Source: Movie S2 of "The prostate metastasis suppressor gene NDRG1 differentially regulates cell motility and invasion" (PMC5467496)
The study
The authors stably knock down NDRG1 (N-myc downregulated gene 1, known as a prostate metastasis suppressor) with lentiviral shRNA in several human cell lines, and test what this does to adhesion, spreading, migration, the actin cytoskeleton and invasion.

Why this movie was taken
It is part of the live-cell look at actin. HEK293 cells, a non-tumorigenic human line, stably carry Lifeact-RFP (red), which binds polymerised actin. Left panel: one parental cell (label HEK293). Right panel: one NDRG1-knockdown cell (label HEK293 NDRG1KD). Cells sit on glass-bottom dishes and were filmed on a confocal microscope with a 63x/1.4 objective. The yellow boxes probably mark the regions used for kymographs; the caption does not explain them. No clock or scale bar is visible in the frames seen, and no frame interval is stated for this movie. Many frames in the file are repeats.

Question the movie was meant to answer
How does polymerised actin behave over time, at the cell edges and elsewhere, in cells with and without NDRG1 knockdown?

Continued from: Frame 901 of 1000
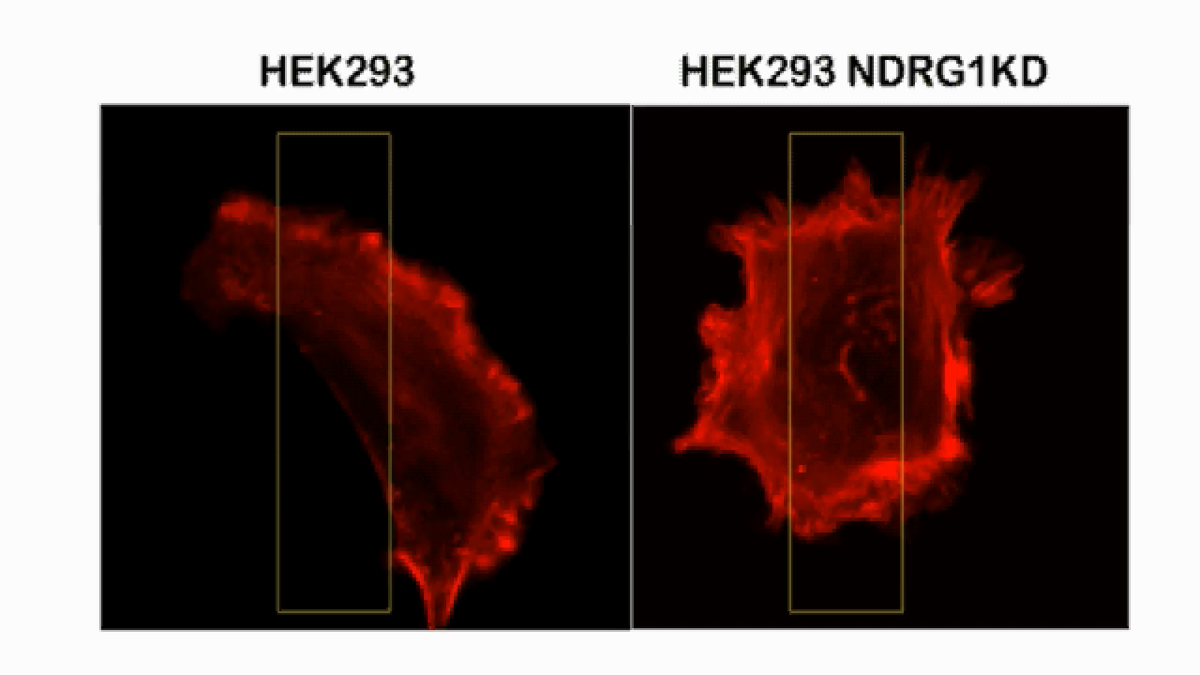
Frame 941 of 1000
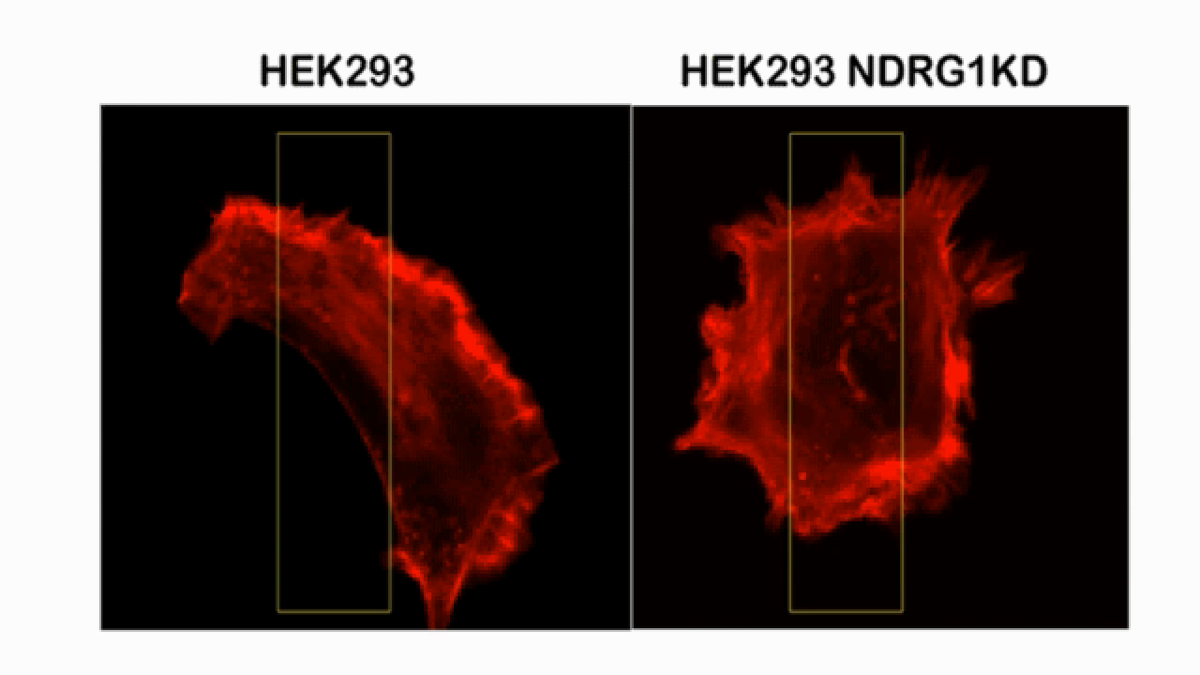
The parental cell brings back F-actin signal along its whole shoulder in one abrupt step, with almost no advance of the margin. The scalloped clumps join into a dense, toothed Lifeact-RFP band, and the compact focus between the lobes gives way to small spikes. Renewed assembly and ruffling probably contribute. However, long body streaks, a dim strip inside the concave edge and fine puncta near the tail all sharpen together, so refocusing or a time gap likely explains part of the rise. The preceding cell-wide dimming is therefore weak evidence of filament loss.

Shape changes are safer to read. The left lobe's rounded margin draws into angular corners with F-actin along the edge between them, consistent with adhesions resisting contraction. The straight bundle running into the front's narrow point becomes clearer, supporting the bundled-filament interpretation. The dense concave corner beside the tail weakens, probably as local tension or anchorage falls.

The knockdown cell narrows its flank fan into longer spikes and slightly reshapes its upper corner. Its lower bundle stays frayed, while the other bundles and central structure persist.

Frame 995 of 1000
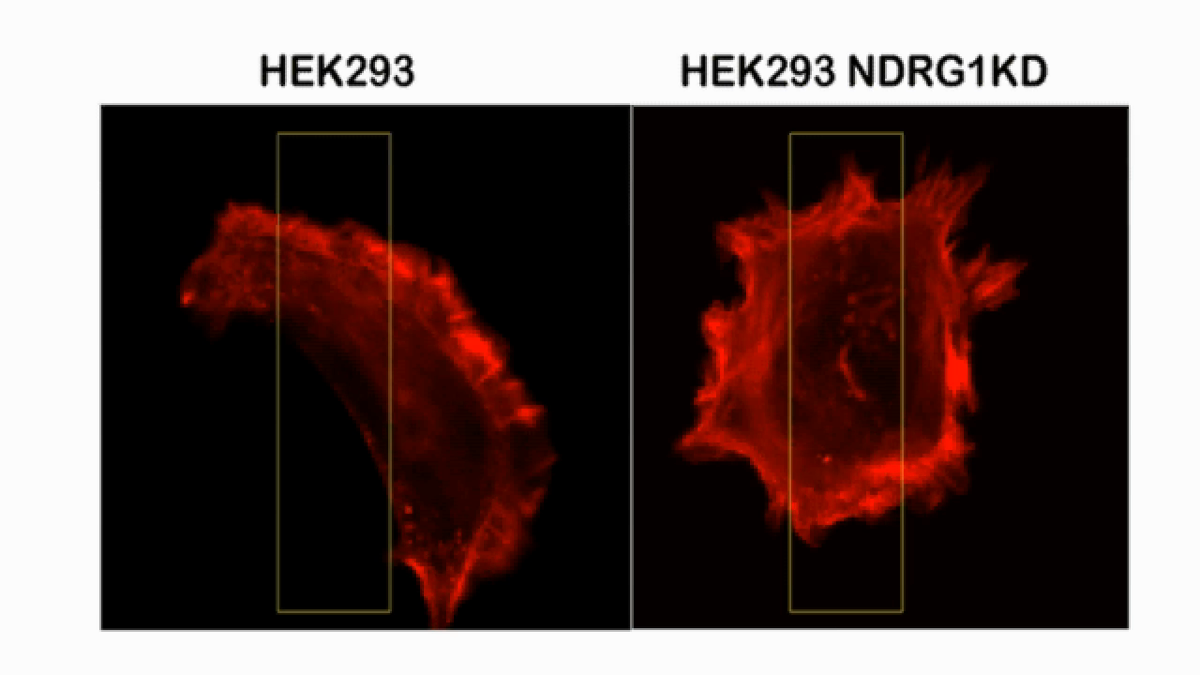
The parental cell loses F-actin signal across its whole area again, then rebuilds it mainly at the edge. The abrupt fall reverses the previous rise, supporting the view that focus contributes to these swings. But the shoulder then regains ragged clumps and the margin toward the left lobe thickens, while the body streaks and concave edge stay dim. Focus alone explains that selective recovery poorly, so renewed branched assembly in ruffles is likely. Notches deepen between the clumps as small projections sharpen, perhaps where membrane draws back between folds.

The front's narrow point holds its position while the bundle inside it fades, so the protrusion outlasts much of its F-actin signal and is probably anchored. The left lobe's lower corner also fades, though a focus persists at its tip. Neither end advances clearly.

The knockdown cell slightly lengthens one lower corner and reshapes its spikes, while the frayed part of its lower bundle brightens a little and the central structure persists. It has now spread by roughly 15% in area since the start. In this pair the parental outline changed about twice as much per step, but single cells cannot establish that knockdown caused the difference.

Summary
A cell's outline depends on actin assembly pushing the membrane out, myosin pulling it in and adhesions resisting both. Lifeact-RFP shows only the polymerised actin. The file shows 40 states, each held for 25 frames; with no clock, times are frame numbers.

The parental cell began with two lobes, an arm and a narrow tail that leaves the field (frame 1). Its broad lobe advanced at a nearly constant pace per step while the arm shortened gradually, then collapsed about three times faster into the body (by 225–275). Probably adhesions failed under contraction. Protrusion then moved around the broad lobe, and the cell and its tail shifted toward it (323–481). By 531 the cell was a crescent, with a ruffling convex margin and a smooth concave edge ending in the tail. From 575 to 995, dense F-actin formed, broke up and re-formed along the convex margin with little net advance, although focal changes affected some brightness swings.

The knockdown cell hardly moved, but its frame was not fixed. Its spiky lower fringe condensed into a smooth concave bundle (by 275), its upper bundle weakened (by 531), and half the lower bundle frayed (by 871). From about 425 a fan on one flank kept advancing, and the cell spread by roughly 15%.

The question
The movie answers this partly. In the parental cell, F-actin at the edge is repeatedly rebuilt and redistributed, first with large shape change (1, 275, 531), later with ruffling and little spreading (781, 995). Its body fibres appear and fade, but focus confounds this. In the knockdown cell, dense bundles and spikes border a dim centre throughout, but the bundles thin, condense and fray. Its outline changes by about 3% of cell area per step, against about 5–7% for the parental cell.

The difference in organisation and reshaping is clear for this pair. Whether NDRG1 loss causes it is not, because there is one cell each. In a second pair from the same study, filmed only at the leading edge, the knockdown edge keeps sending out fans and spikes while the parental edge becomes smooth, so lower edge activity is not a general knockdown trait. In cancer cells NDRG1 reduces ROCK1/pMLC2 signalling (PMC4496188), which could link its loss to thick bundles; nothing here measures myosin. With no stated interval and no photobleaching, turnover rates cannot be measured.

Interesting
First, the parental cell separates a ruffling convex margin from a smooth concave edge (531–995). In epithelial colonies, actin cables assemble at concave edges and focal adhesions at convex ones (PMC10482382); tension could act similarly here. I am confident of the pattern, not the cause; Rac/Rho biosensors and laser-cutting that edge would test it.

Second, the knockdown cell's central curved actin structure persists but shortens, while short rods form beside it (from 361–425) and become nested arcs (by 727). They could be dorsal folds, or actin around the nucleus or an internal membrane. I am confident they exist and unsure of their identity. Z-stacks with nuclear and membrane dyes, in many cells of both lines, would show whether they are specific to knockdown.

Third, the parental cell often advances beside its densest edge actin rather than within it, and a dim sheet filled the hollow between its lobes (481, 675, 727, 901). Dense bands may be ruffles that fail to adhere. I am moderately sure; imaging paxillin with TIRF and tracking the edge, with Arp2/3 inhibition, would test this.

